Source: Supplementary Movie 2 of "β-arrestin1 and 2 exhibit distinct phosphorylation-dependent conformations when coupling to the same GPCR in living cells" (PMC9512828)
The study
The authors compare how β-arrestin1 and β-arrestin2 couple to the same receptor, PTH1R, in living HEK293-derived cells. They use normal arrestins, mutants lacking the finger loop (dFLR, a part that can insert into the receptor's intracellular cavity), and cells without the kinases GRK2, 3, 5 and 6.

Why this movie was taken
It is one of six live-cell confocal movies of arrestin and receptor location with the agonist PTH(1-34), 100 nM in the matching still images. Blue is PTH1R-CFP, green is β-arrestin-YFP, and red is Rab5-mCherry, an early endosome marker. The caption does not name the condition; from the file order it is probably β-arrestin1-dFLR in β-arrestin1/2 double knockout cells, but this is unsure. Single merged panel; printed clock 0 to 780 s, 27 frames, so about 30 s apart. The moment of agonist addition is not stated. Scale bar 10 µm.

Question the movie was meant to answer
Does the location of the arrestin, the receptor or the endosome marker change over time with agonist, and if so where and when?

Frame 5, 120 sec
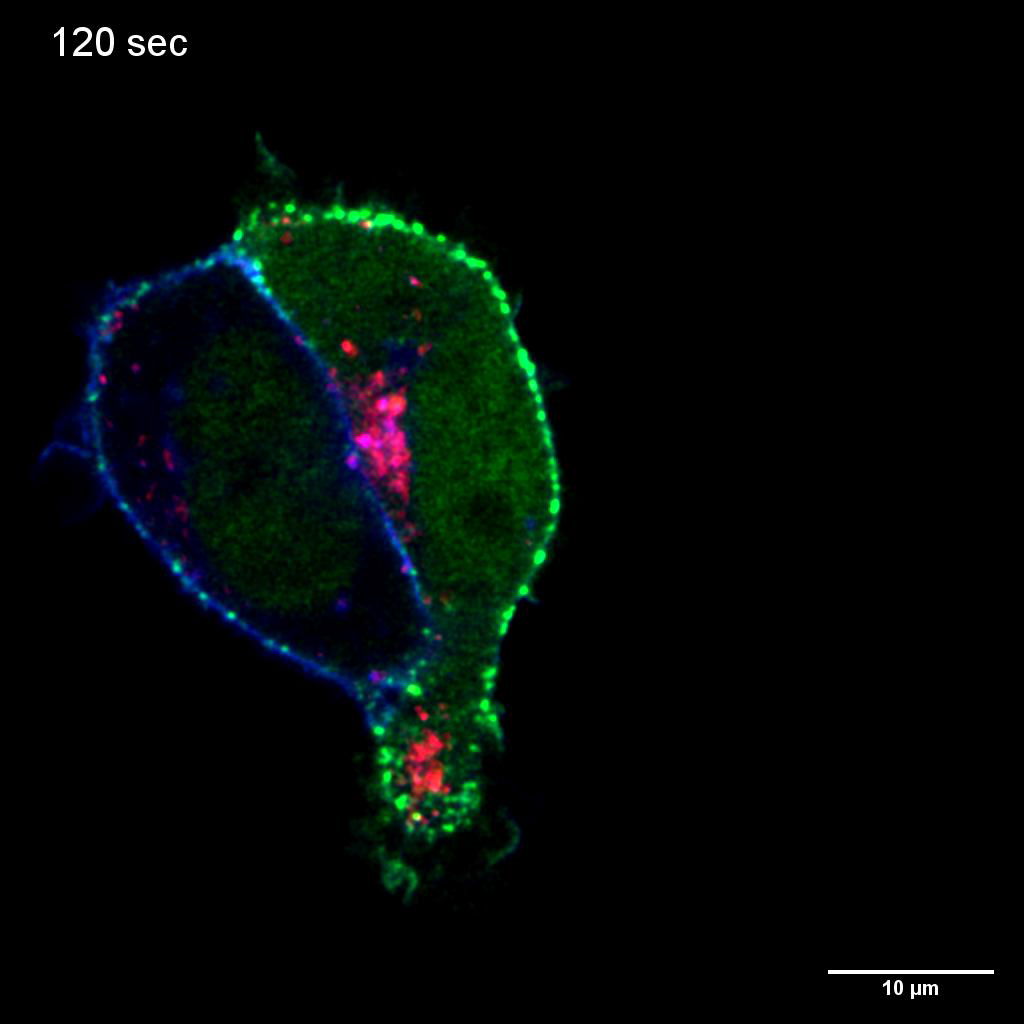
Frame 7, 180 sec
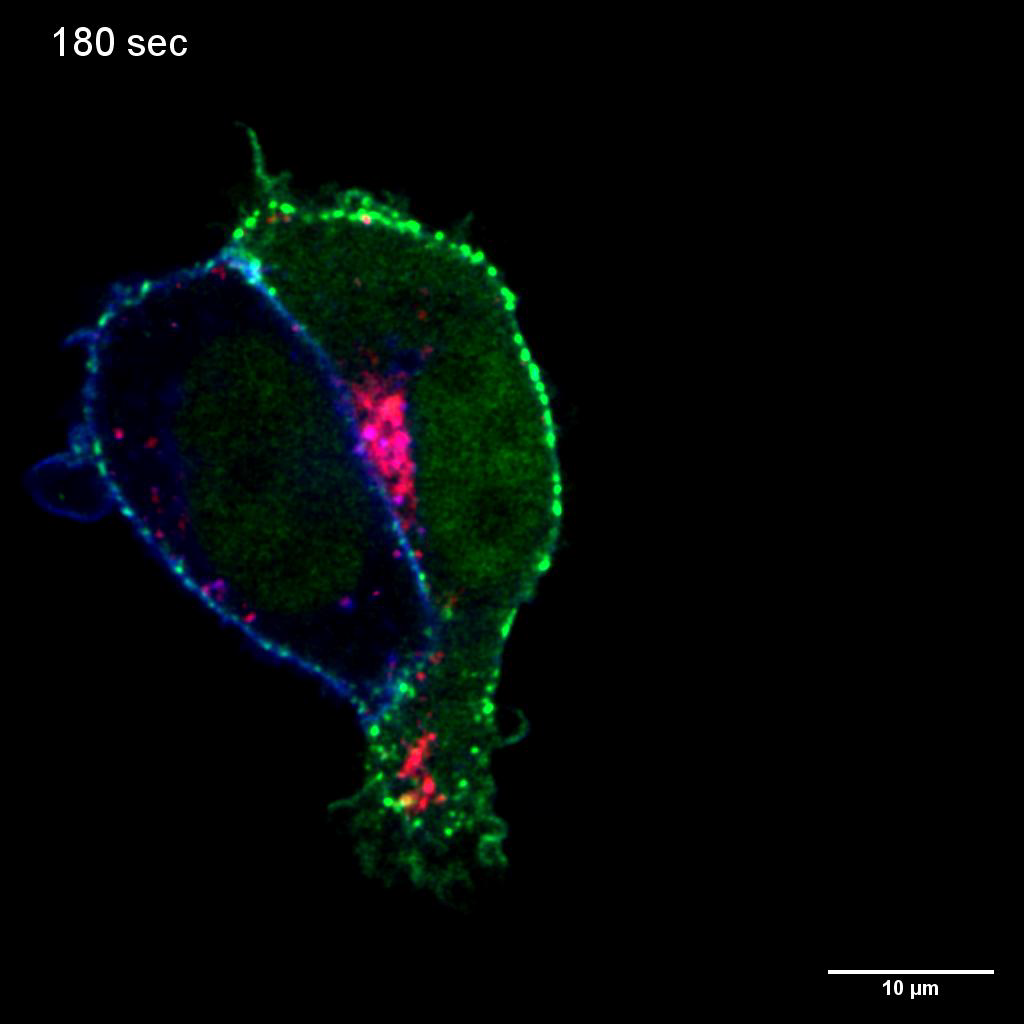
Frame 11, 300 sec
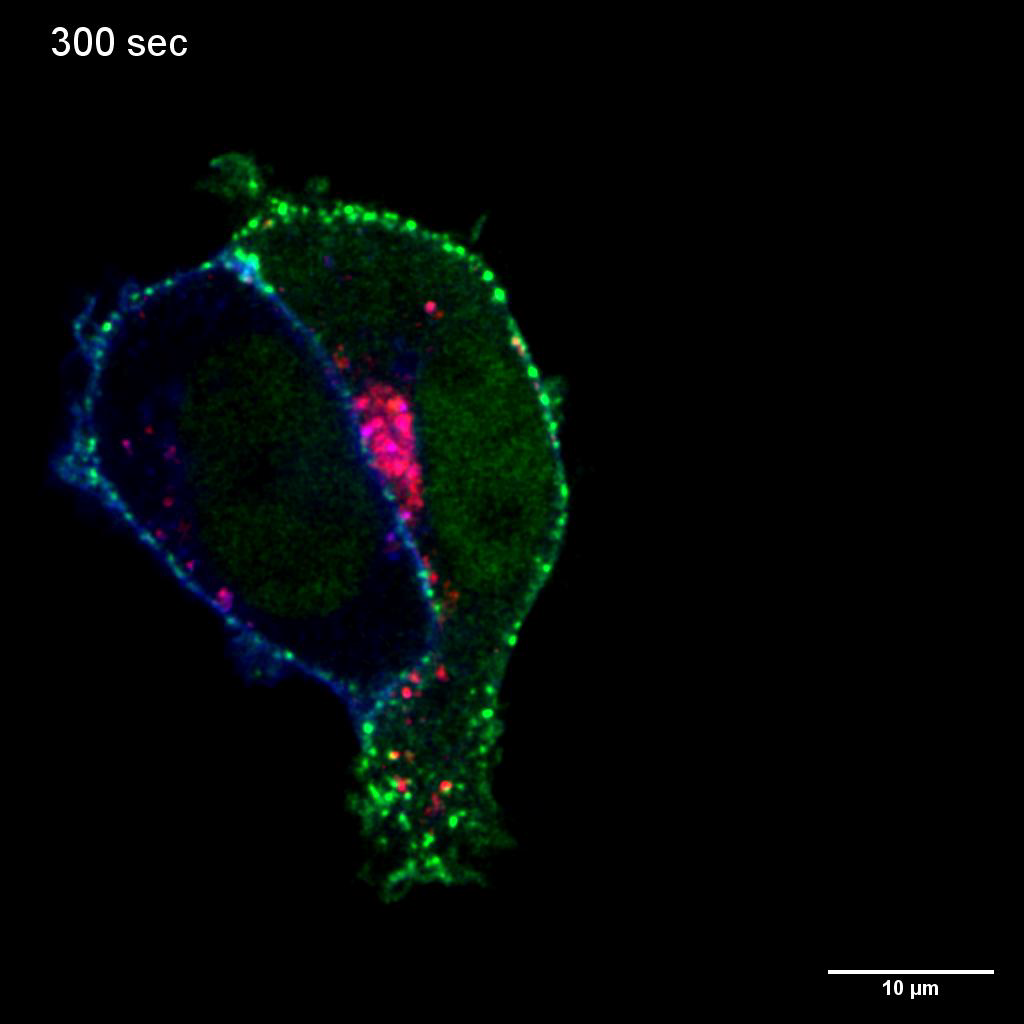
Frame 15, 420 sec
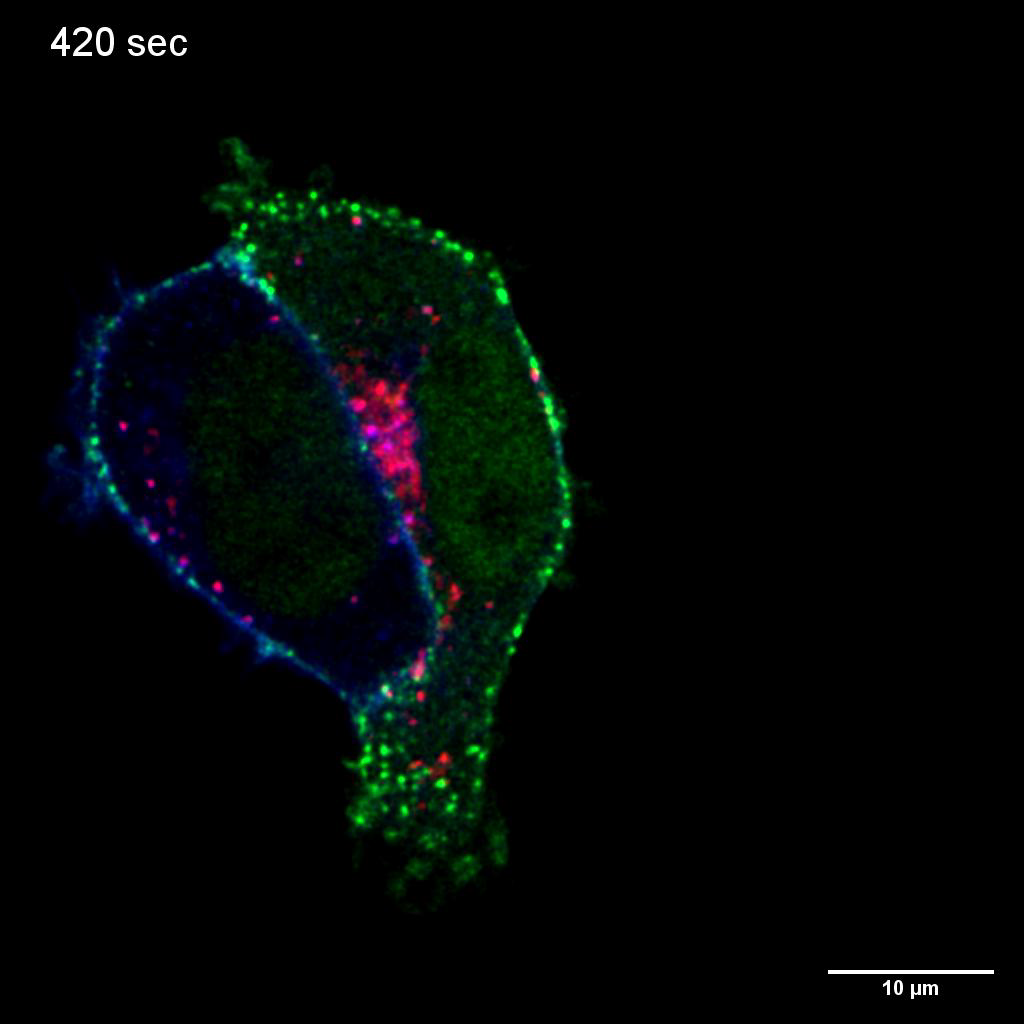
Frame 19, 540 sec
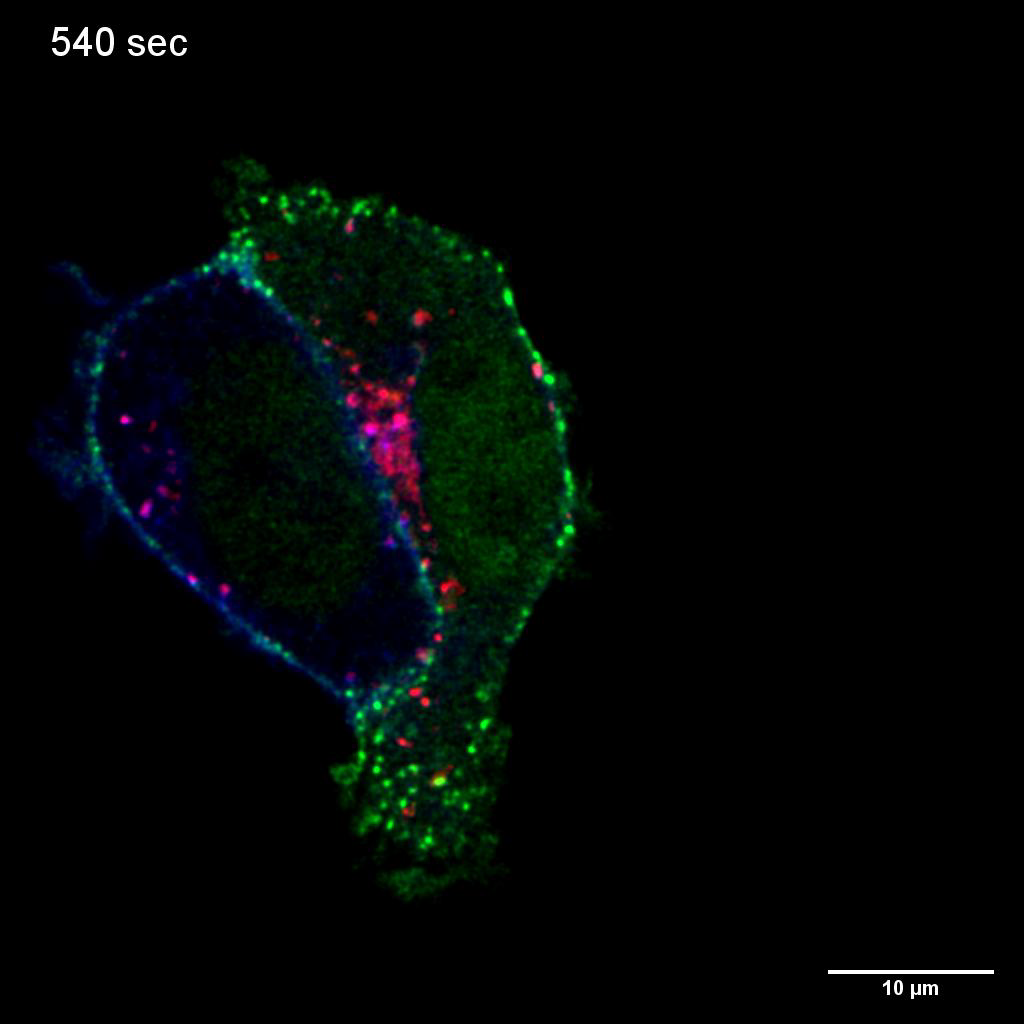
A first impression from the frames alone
The cell with more arrestin builds the stronger bead line but shows fewer new arrestin-free receptor endosomes. Frames: the arrestin-rich cell has the brightest bead line and only a few new receptor-positive Rab5 spots outside the perinuclear group, whereas the arrestin-poor, receptor-rich cell gains conspicuous ones from about 360 s and they grow brighter to about 630 s. Inference: this arrestin may hold receptor at the surface or stall pits, so uptake falls as its level rises; a tail-only binding mutant could act this way. A simpler view is that the neighbour just has more receptor and too little arrestin to label its endosomes. That second view also weakens the claim that arrestin must have let go before uptake.

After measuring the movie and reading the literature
Arrestin-poor cell simply began with more receptor
Of two touching cells, the one with more arrestin showed fewer bright new receptor spots inside, but it also began with roughly half as much receptor at its surface, so this single pair cannot show that arrestin held the receptor back.

The decisive test cannot be run: the movie holds one arrestin-rich and one arrestin-poor cell, and receptor level differs between them too. What follows narrows the reading; it does not measure a dose effect.

Seen. After PTH, arrestin leaves the cytoplasm within 90 s and forms surface beads, brighter in the arrestin-rich right cell (207 v 119; 206 v 49 by rays). Bright receptor-plus-Rab5 spots later stand out inside the left cell: 6.0-6.8 per frame v 2.0-3.2 in the right interior, but 4.2-6.0 once near-edge spots are included. Some left spots were present and bright before 60 s. They lack arrestin in 95-100% of cases; right-cell spots do not all lack it. The observation is partly right.

Does more arrestin mean less uptake? The left cell starts with 1.7-2 times the edge receptor. When spots are judged against each cell's own starting receptor, late interior numbers and contrast are about equal. Edge receptor also falls similarly, to 37-46% (right) and 44-45% (left) by rays. Against this, growth from time zero does favour the reader's idea: left contrast per receptor rises 1.26 to 1.95, right interior falls 2.88 to 2.39. Measured from the later low point, the right cell gains less in its interior but more when near-edge and perinuclear spots count. Some fixed-threshold values also favour the left. CFP fading and energy transfer could dim the right cell. The measures disagree, and a holding effect is not established.

Other movies. Ten cells in three movies show no negative relation between arrestin and endosomal receptor per edge receptor (rho 0.21, p 0.57), a rough comparison in other conditions.

The weak-label view. In movie 1, probably wild-type, one cell with similarly low arrestin still has 41-46% arrestin-positive receptor endosomes, after its rim is removed. This weakens, without excluding, the idea that the neighbour lacked arrestin to show.

Source paper. It already reports arrestin1-dFLR at the membrane, reduced co-internalisation and receptor reaching Rab5. Over 43 images co-localisation rises above baseline (p<0.0001), but it does not differ significantly from no arrestin, and arrestin levels are pooled. A referee raised expression as a confound. Tail-only arrestin contact supports endocytosis of β2V2R, the nearest outside result I opened, and is proposed to do so at the glucagon receptor.

Verdict. Unequal receptor, with different endosome layout, is the likeliest account (about 60%). A hold by arrestin is possible (about 12%) but not supported. Nothing here is new beyond an untested dose question.

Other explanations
1. More arrestin1-dFLR holds receptor at the surface or stalls pits (about 12%). For: long-lived beads; growth from time zero and interior-only gain, both lower in the rich cell. Against: edge receptor is not retained more; late interior spots per starting receptor are about equal; the source's population data do not show reduced uptake with dFLR. Those data pool arrestin levels, so they do not test dose.
2. CFP fading or CFP-to-YFP energy transfer hides receptor in the rich cell (about 10% as main cause, likely contributor). For: whole-cell CFP falls to 29% (right) v 43% (left), with a 46% right drop in 90 s. Against: the neighbour also dims 31% in 90 s, and arrestin-free endosomes should not be quenched. Not separable in this merged movie.
3. Different layout or focal plane (about 13% alone): most right-cell Rab5 sits in one dense perinuclear group where spots cannot be resolved.
4. The reader's second view has two halves. More receptor in the neighbour: supported. Too little arrestin to label its endosomes: weakened, not excluded. In movie 1 (probably wild-type arrestin1), 1 of 1 cell with comparably low starting green (22 v 36 here) has 41-46% green-positive receptor endosomes late, and this survives removing a 30 px rim (2% at start), against 0-4% here. Display gains may differ.
Remaining 5%: other differences between cells.

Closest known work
Nearest: PMC9512828 (source; opened). Same: βarr1-dFLR beads at the membrane, poor co-internalisation, receptor still reaches Rab5. Different: no dose analysis per cell. Left as new: only an untested dose effect in one cell pair.
PMC5105198 (opened, passages): β2V2R lacking intracellular loop 3, without core contact to arrestin1, internalises well and slightly faster; mutation is in the receptor, not the arrestin, and no dose test.
PMC10447241 (opened, passages): tail-engaged arrestin at the glucagon receptor, same receptor family, proposed to govern membrane recruitment and endocytosis; no dose test.
PMC9681205 (opened, but the keyword read returned one methods passage; otherwise abstract): distinct endocytic triggers of arrestin.
PMC4227836, PMC10907292 (not opened, abstracts): CB1R pit dwell times with arrestin; arrestin-independent VIPR1 uptake.

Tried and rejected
Earlier version of this report said the rich cell took up no less per receptor and lost more edge receptor. Withdrawn: independent rays show similar edge loss, and uptake growth depends on baseline and compartment. Also corrected: raw left > right interior is not true at every time and threshold (0-60 s at Bd>20: 5.7 v 6.3 spots).
Fixed thresholds: biased against the dimmer cell, so repeated with thresholds scaled to each cell.
Resampling intervals: frames of one cell, not replication.
Cross-movie comparison: hand polygons, shared contacts, different gains, conditions inferred from file order.
Needed but cannot be run here: surface loss per receptor in many cells sorted by both levels, arrestin-free cells in the same set, unmerged CFP with a bleaching and energy-transfer control. The moment of PTH addition is not marked.

